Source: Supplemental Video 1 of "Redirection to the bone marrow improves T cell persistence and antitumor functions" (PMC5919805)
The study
The authors use a retrovirus to make mouse CD8+ T cells overexpress the chemokine receptor CXCR4, together with a GFP reporter, and compare them with T cells carrying GFP alone. They test where the cells go after transfer into mice and how they behave there.

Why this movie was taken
It is one of two example movies of CXCR4-overexpressing T cells (two others show control cells). Intravital confocal imaging of the skull (calvarial) bone marrow in a living, non-irradiated Rag1-knockout mouse, 8 weeks after T cell injection. Green: transduced T cells (GFP). Red: CXCL12+ cells associated with vessels, labelled by intravenous anti-CXCL12-PE shortly before imaging. Blue: vasculature (intravenous Cy5-dextran). The grey/white signal is not explained in the text available. Single panel; 30 min in total, 61 frames, so about 30 s apart if evenly spaced. No clock or scale bar is visible in the frames seen.

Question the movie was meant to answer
How do CXCR4-overexpressing T cells behave over time in the bone marrow, in relation to vessels and CXCL12+ cells?

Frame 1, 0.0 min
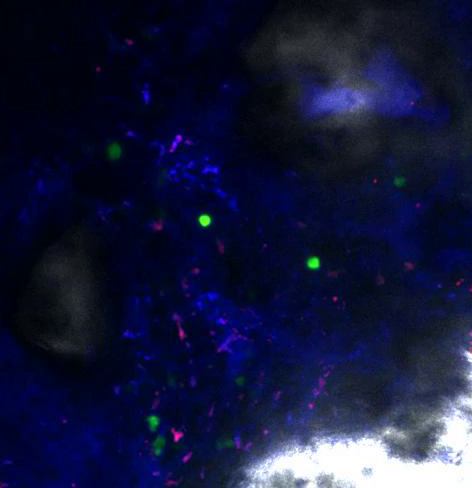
Transferred CD8+ T cells are living in the skull marrow of a mouse that has no lymphocytes of its own, eight weeks after injection, so the population is well established. Individual cells may still be recent arrivals, because most marrow memory T cells are thought to be motile and to recirculate through the blood (PMC4754413). In marrow generally, stromal cells around the sinusoids and the endothelium make CXCL12, which signals through CXCR4 to draw leukocytes in, strengthen integrin adhesion and hold them in the niche. Forcing CXCR4 expression should make T cells more responsive to that cue; the movie asks whether they patrol, stay put or keep close to vessels and CXCL12+ cells.

About ten GFP+ T cells are scattered singly or in loose groups. The two brightest are compact and round, without an obvious leading edge or uropod, which suggests little migration at this instant, though one frame cannot show motility. Fainter cells probably lie deeper, or express less GFP. Anti-CXCL12 marks short chains and spots, some overlapping dextran, as expected for a vessel-associated source reached from the blood. Dextran is itself patchy, perhaps partly taken up by endothelium or phagocytes. Several T cells near the lower edge sit among CXCL12+ cells, while the two brightest have none clearly touching them. The unexplained grey signal is probably bone.

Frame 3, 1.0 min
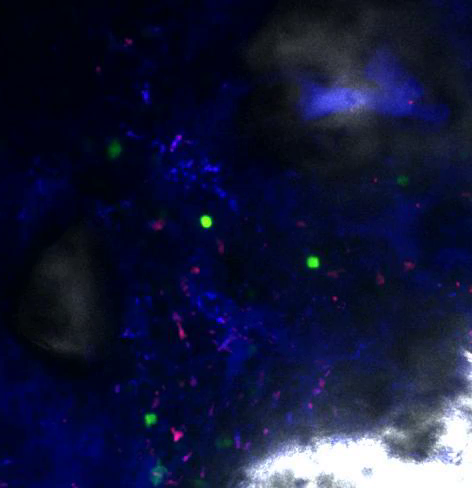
The T cells now differ in behaviour: at least one is crawling while the two brightest stay almost where they were. In the pair near the lower CXCL12+ cells, the lower T cell stretches out at 0.5 min, then by 1.0 min has moved about two cell diameters away from its neighbour. Lengthening before displacement fits amoeboid crawling, in which actin pushes the front forward and myosin pulls the rear along. Because the CXCL12+ cells and vessels hold their positions, this is not tissue drift, and the step is far too slow for free blood flow, though crawling inside a vessel remains possible. It ends overlapping a dextran patch, perhaps beside a vessel, but it could lie above or below it.

Its neighbour barely shifts. One bright cell becomes slightly oval and nudges over, probably probing its surroundings; the other stays compact, supporting the earlier inference from its round shape. Local adhesion or activation state probably matters, since all carry the same CXCR4 construct.

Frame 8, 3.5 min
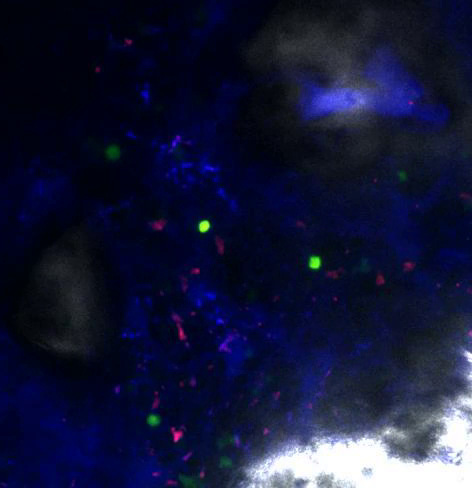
The T cells keep splitting into a stationary group and a motile one. The earlier crawler probably turns: it reaches the edge of the view by 1.5 min, then swings through roughly a right angle and travels nearly three cell diameters alongside the lower CXCL12+ cells, with its outline changing throughout. A fainter T cell comes in from the probable bone edge and covers a similar distance, so this strip of marrow is being crossed from both sides. A second motile cell probably appears further up: a faint T cell emerges beside a CXCL12+ cell and slips past it by about two and a half cell diameters, toward the second bright cell. Contact with a CXCL12+ cell, if it occurred, did not arrest it.

The two brightest cells stay round; one creeps less than half a diameter, and its oval outline turns, suggesting cortical activity without sustained polarity. The stationary member of the lower pair loses its lobes and rounds up. High CXCR4 therefore does not impose one behaviour: graded CXCL12 may guide crawling, whereas uniform CXCL12 or firm integrin adhesion may favour staying. That explanation is a guess, as neither gradients nor adhesion is shown.

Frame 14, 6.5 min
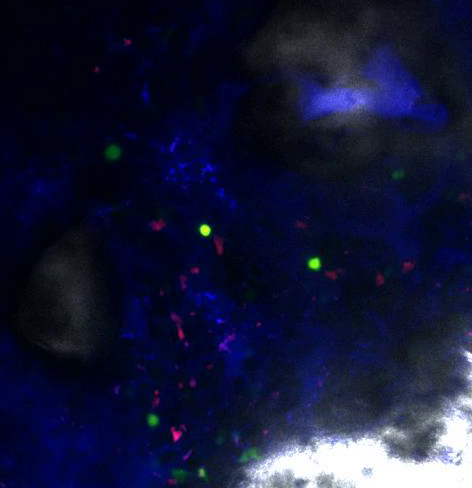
A faint motile T cell now shows that crawling cells can turn sharply around neighbours rather than settle beside them. It crosses about three cell diameters toward the second bright T cell by 5.0 min, almost touches it, then swings sideways through about a right angle and passes over or under the adjacent CXCL12+ cell, fading by 6.5 min, probably as it leaves the focal plane. Neither neighbour holds it, which strengthens the idea that a CXCL12+ cell alone is not a stop signal. If the two T cells did touch, the bright one did not visibly respond.

The other bright cell rounds up and creeps less than half a diameter toward its nearest CXCL12+ cell, without stretching or reaching it. Slow chemotaxis is possible, but so is undirected jostling while loosely attached. The dim cell further up and the anchored lower one hold position, while faint cells along the lower edge keep reshuffling.

The anti-CXCL12 pattern is changing too. Many small spots, several of them over dextran, have faded since the start, while CXCL12+ cells beside the two bright T cells, and those T cells themselves, label more strongly. Injected antibody may be passing from the vessels into the marrow, though a slow change of depth could contribute.

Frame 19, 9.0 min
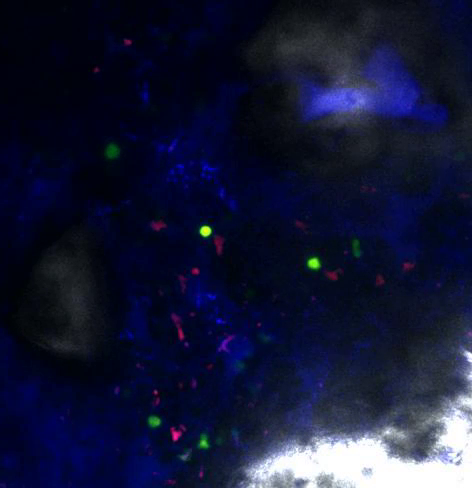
The motile T cells keep patrolling in and out of the imaged depth while the anchored ones stay put. Two faint cells at the lower edge can now be followed more confidently: both work past the CXCL12+ cells with changing, often drawn-out outlines. The more easily followed one advances about two to three cell diameters, consistent with amoeboid crawling rather than passive drift, since the rounded T cell nearby barely moves.

A faint cell near the upper vessel fades by 8.5 min as another appears beyond the second bright cell and lengthens by 9.0 min. That gap is too wide for one cell to crawl in half a minute, so this is probably a different cell rising into focus, perhaps the one that turned earlier. Beside a dextran patch, a dim T cell stretches from about 8 min and crawls between one and two diameters, ending over the margin of the patch, so at least one cell approaches this probable vessel from the marrow side.

The bright cell that had crept about one diameter toward its CXCL12+ neighbour briefly turns oval, then rounds up with almost no advance. The pause does not separate interrupted chemotaxis from jostling at an attachment.

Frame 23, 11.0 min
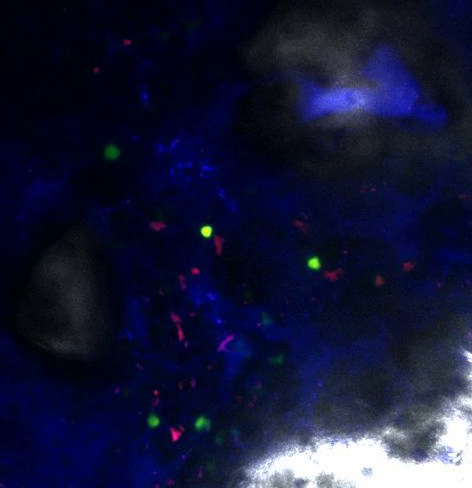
The T cells around the dextran patch now prove to be crawlers. One changes outline at each step and moves steadily about two cell diameters away from it toward the probable bone edge in two minutes. Meanwhile the one that came from the marrow advances between one and two diameters onto the patch and lies over it, so cells both leave and approach this probable vessel. By 11 min another faint T cell has emerged near where the first set out. Cells may share a route along a vessel wall or stromal strand, but short tracks cannot separate that from chance.

The T cell beyond the second bright one dims by 9.5 min, yet faint GFP can probably be followed about three diameters further. It stretches toward a CXCL12+ cell and overlaps it at 11.0 min. Contact or a pass at another depth would both fit.

Along the lower edge, the drawn-out T cell disappears, and its neighbour breaks into two or more lobes before ending as one compact body. Overlapping cells separating and regrouping, or one cell extending and retracting protrusions, would both fit; division is not shown. The two brightest cells barely move, and the first makes no further advance on its CXCL12+ neighbour.

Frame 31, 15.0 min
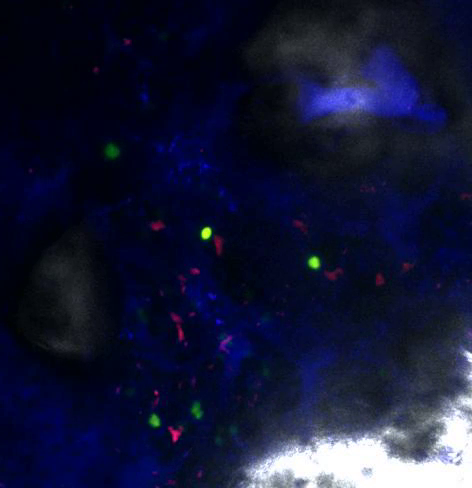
The lobed T cell beside the lower CXCL12+ cell is active without travelling far. It changes outline at nearly every step, reaches up and slightly inward, partly backtracks around 13 min, then stretches out again, netting about one cell diameter in four minutes. Its lobes recur without any piece leaving, which favours one T cell extending and retracting protrusions over two separating, though overlap remains possible. Actin is probably driving local search while adhesion or competing cues prevent sustained advance. Its anchored neighbour lengthens briefly at 14.5 min and rounds up again, so staying put does not mean being inert.

The T cell over the dextran patch spreads into an arc by 13 min, and most of its GFP then moves onto the CXCL12+ streak beside the patch, where it sits at 15 min. A second piece of GFP, probably another T cell, sets out from the patch in a direction similar to that of the first crawler, which itself fades after 11.5 min. This gives a shared path some support, even though the apparent follower lingers in place. The faint T cell overlapping a CXCL12+ cell at 11 min probably reappears about two diameters beyond it at 12 min, so that encounter did not hold it. The two brightest cells remain anchored, one slightly oval.

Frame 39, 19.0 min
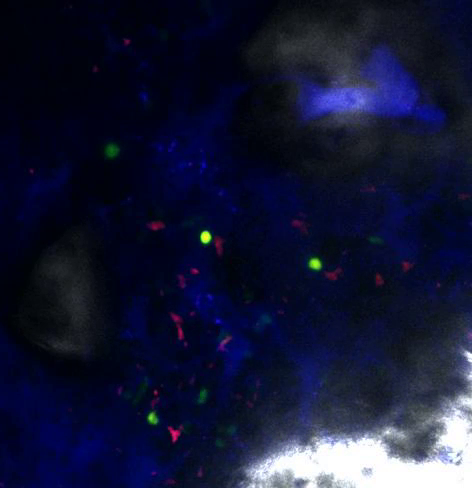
Crawling T cells keep crossing this marrow region while the anchored ones hold on. The clearest case is a faint T cell that runs from beside the CXCL12+ chain toward the anchored lower cell, about seven cell diameters in four minutes. It ends drawn out, which fits sustained actin-driven polarity, although its dimness leaves the early track less certain.

The lobed cell stretches and advances about one diameter by 16.5 min, pauses, then lengthens again by 19.0 min. This looks like stop-and-go search. The anchored cell beside it only changes outline.

The brightest T cell creeps under half a diameter from about 17 min. Together with its earlier steps, this has brought it from more than two and a half diameters to about one and a half from its CXCL12+ neighbour, centre to centre, so slow attraction becomes plausible, though one cell's direction may be chance. Faint elongated T cells appear near both bright cells late in the interval, probably entering the focal plane. Dim GFP persists beside the CXCL12+ streak next to the dextran patch, shifting off it and back, consistent with a T cell lingering near the vessel, though overlap does not prove contact.

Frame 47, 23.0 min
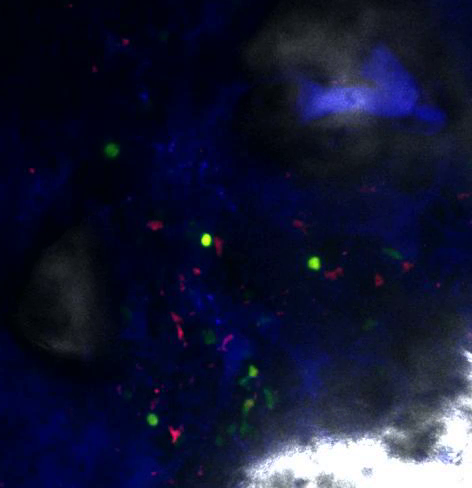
The lobed T cell has switched from local search to sustained crawling, so the stationary and motile groups are not fixed types. It moves away from the anchored lower cell, with its outline changing throughout, and covers about five cell diameters, which fits actin-driven amoeboid migration. By 23.0 min it joins a loose group of T cells, two or more of which probably arrived from another depth or from outside the view from about 21 min. GFP overlaps small CXCL12+ spots there, so a shared cue is possible, but a common path or chance would also gather them.

The drawn-out runner turns back. It stalls near the anchored lower cell until about 20 min, then retraces its route past the CXCL12+ chain for about seven diameters by 23 min. The former front becomes the rear, so its polarity has reversed, and neither the T cell nor the CXCL12+ cells it passed held it.

The T cell lingering at the CXCL12+ streak now separates from it by about one diameter. Conversely, the faint cell beyond the second bright one stretches and approaches a CXCL12+ cell without clearly touching it. The two brightest cells stay anchored; one creeps less than half a diameter alongside its CXCL12+ neighbour.

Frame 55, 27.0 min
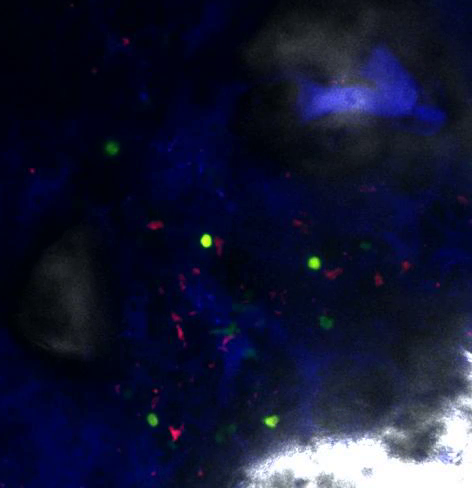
The loose group of T cells proves transient. It thins within about 1.5 min as its members drift apart or fade, so it was a crossing point rather than a stable cluster, and I lose the formerly lobed crawler there. Another member can be followed out: it crawls about four diameters inward and ends over the edge of the dextran patch, again linking this zone with the probable vessel. Close to the probable bone surface, a T cell shows as a small spot from 23.5 min, dims while creeping inward, then returns bright and lobed at 27.0 min, most likely by climbing into focus rather than switching on GFP so quickly.

A faint T cell crawls inward below the second bright cell, about four diameters in four minutes, changing shape throughout, which fits amoeboid search. The T cell that had stretched toward a CXCL12+ cell beyond the bright one stays next to it for about three minutes, then moves off by 27 min, so this was a pause rather than lasting arrest. At the CXCL12+ streak, the T cell that had separated stretches back over it by 24.5 min, and GFP stays there. Repeated visits, perhaps by more than one cell, suggest local retention, though depth could mimic contact.

The two brightest cells remain anchored; one lengthens briefly, then rounds up.

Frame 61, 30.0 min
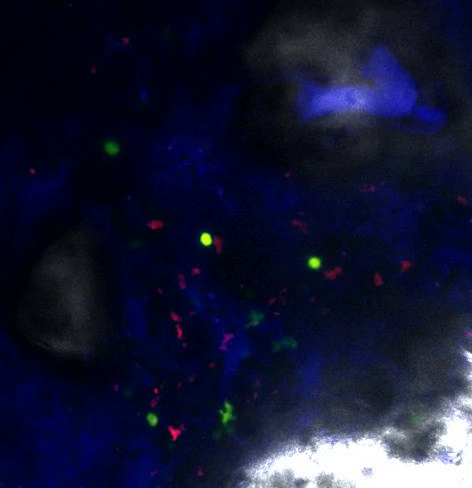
The motile T cells end the movie crawling steadily, while the anchored ones still hold. The T cell near the probable bone surface throws out changing lobes, elongates at 28.0 min and travels about four cell diameters in three minutes. It finally turns inward beside a fainter T cell. Assuming a diameter near 8 µm, that is roughly 10 µm/min, plausible for actin-driven amoeboid migration and above the 5 µm/min average reported for T cells in healthy skull marrow (PMC6423744). The faint crawler below the second bright cell covers a similar distance on its bending path.

GFP at the CXCL12+ streak thins, and a T cell probably from there moves two to three diameters away, leaving the streak nearly bare. This weakens my suggestion of local retention: visits look temporary.

The second bright cell, the lower anchored cell and the dim upper one barely moved in 30 minutes. The other bright cell is still now, but has crept nearly two diameters in all, to rest close beside its CXCL12+ neighbour. CXCR4-overexpressing T cells thus include both stationary cells and patrollers, without consistent arrest at CXCL12+ cells; half an hour of stillness does not prove long-term residence, and only comparison with control cells could show what CXCR4 changes.

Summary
Eight weeks after transfer, CXCR4-overexpressing CD8+ T cells in the marrow show two behaviours, stationary and crawling. Marrow CXCL12 is known to act through CXCR4 both to guide movement and to strengthen integrin adhesion (PMC7726109), so either is plausible. Two bright T cells, the lower anchored cell and a dim upper cell stay compact throughout. One bright cell, however, creeps nearly two diameters in total, about one by 6.5 min and most of the rest between 13 and 24 min, and ends close beside a CXCL12+ cell.

Other T cells crawl with changing, lobed or drawn-out shapes, fitting actin-driven amoeboid migration. They turn sharply (5–6 min), search locally (11–15 min) and then travel (19–23 min), and one runs about seven diameters and retraces its route (15–23 min). A loose group forms near 21–23 min and thins by about 24.5 min. T cells are still crawling at 30 min. CXCL12+ cells shift only a fraction of a cell diameter, which excludes sideways tissue drift as the explanation.

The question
The movie answers partly. Some CXCR4-overexpressing T cells stay put for the half hour while others patrol; 0, 11, 23 and 30 min show both. Stillness here does not prove residence, since most marrow memory T cells are thought to recirculate (PMC4754413). Crawlers pass CXCL12+ cells without consistent arrest (3.5–6.5 and probably 11–12 min); one pauses beside a CXCL12+ cell from about 22.5 to 26 min before leaving, and visits to the CXCL12+ streak beside dextran are temporary (14–30 min). One stationary cell approaches a CXCL12+ neighbour between 0 and 24 min and stays there to 30 min, but the other bright cell keeps its small gap.

Vessel relations are weaker. T cells repeatedly move onto and away from one dextran patch (8–15 and 24–27 min), but depth is unresolved, so contact, crawling inside vessels and exit cannot be judged. The paper's control movies also contain round T cells that hold still, one beside a CXCL12+ cell for 30 min, and crawlers. The split itself therefore cannot be assigned to CXCR4; its proportions, speeds and pauses would need many tracked cells.

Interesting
1. The two brightest T cells and the lower anchored one gain signal in the anti-CXCL12-PE channel, mostly by 6.5 min in the two brightest. Simple GFP spill-over does not explain the rise, because GFP stays nearly constant in the two of them that can be judged. Neighbouring CXCL12+ cells brighten too while many small spots, several over dextran, fade, so antibody spreading from the vessels, or a slow focus change, may be shared causes. The T cells may display CXCL12 on CXCR4 or take up antibody; GFP can also convert to orange–red forms under blue light in low oxygen (PMC7405548). Low confidence. Test with isotype-PE, GFP-only T cells, GFP T cells without antibody and flow cytometry of recovered cells.

2. One bright T cell creeps to a CXCL12+ cell and then stops; the distance between their centres halves. It could be slow chemotaxis ending in adhesion. The displacement is fairly certain, but its direction in one cell may be chance. Test by tracking many cells in three dimensions, with and without the CXCR4 blocker AMD3100 or integrin blockade.

3. Motile T cells recur between the lower dextran patches and the probable bone edge, and two leave one patch in similar directions, while round cells elsewhere hold still. This zone may favour traffic through its vessels, stroma, local cues or oxygen, as T cells in skull marrow move more slowly where oxygen is very low (PMC6423744). Moderate confidence in the pattern, low in the cause, since visibility also varies. Test with volumetric imaging, bone, stromal and oxygen labels, and viability or activation markers for the round cells.

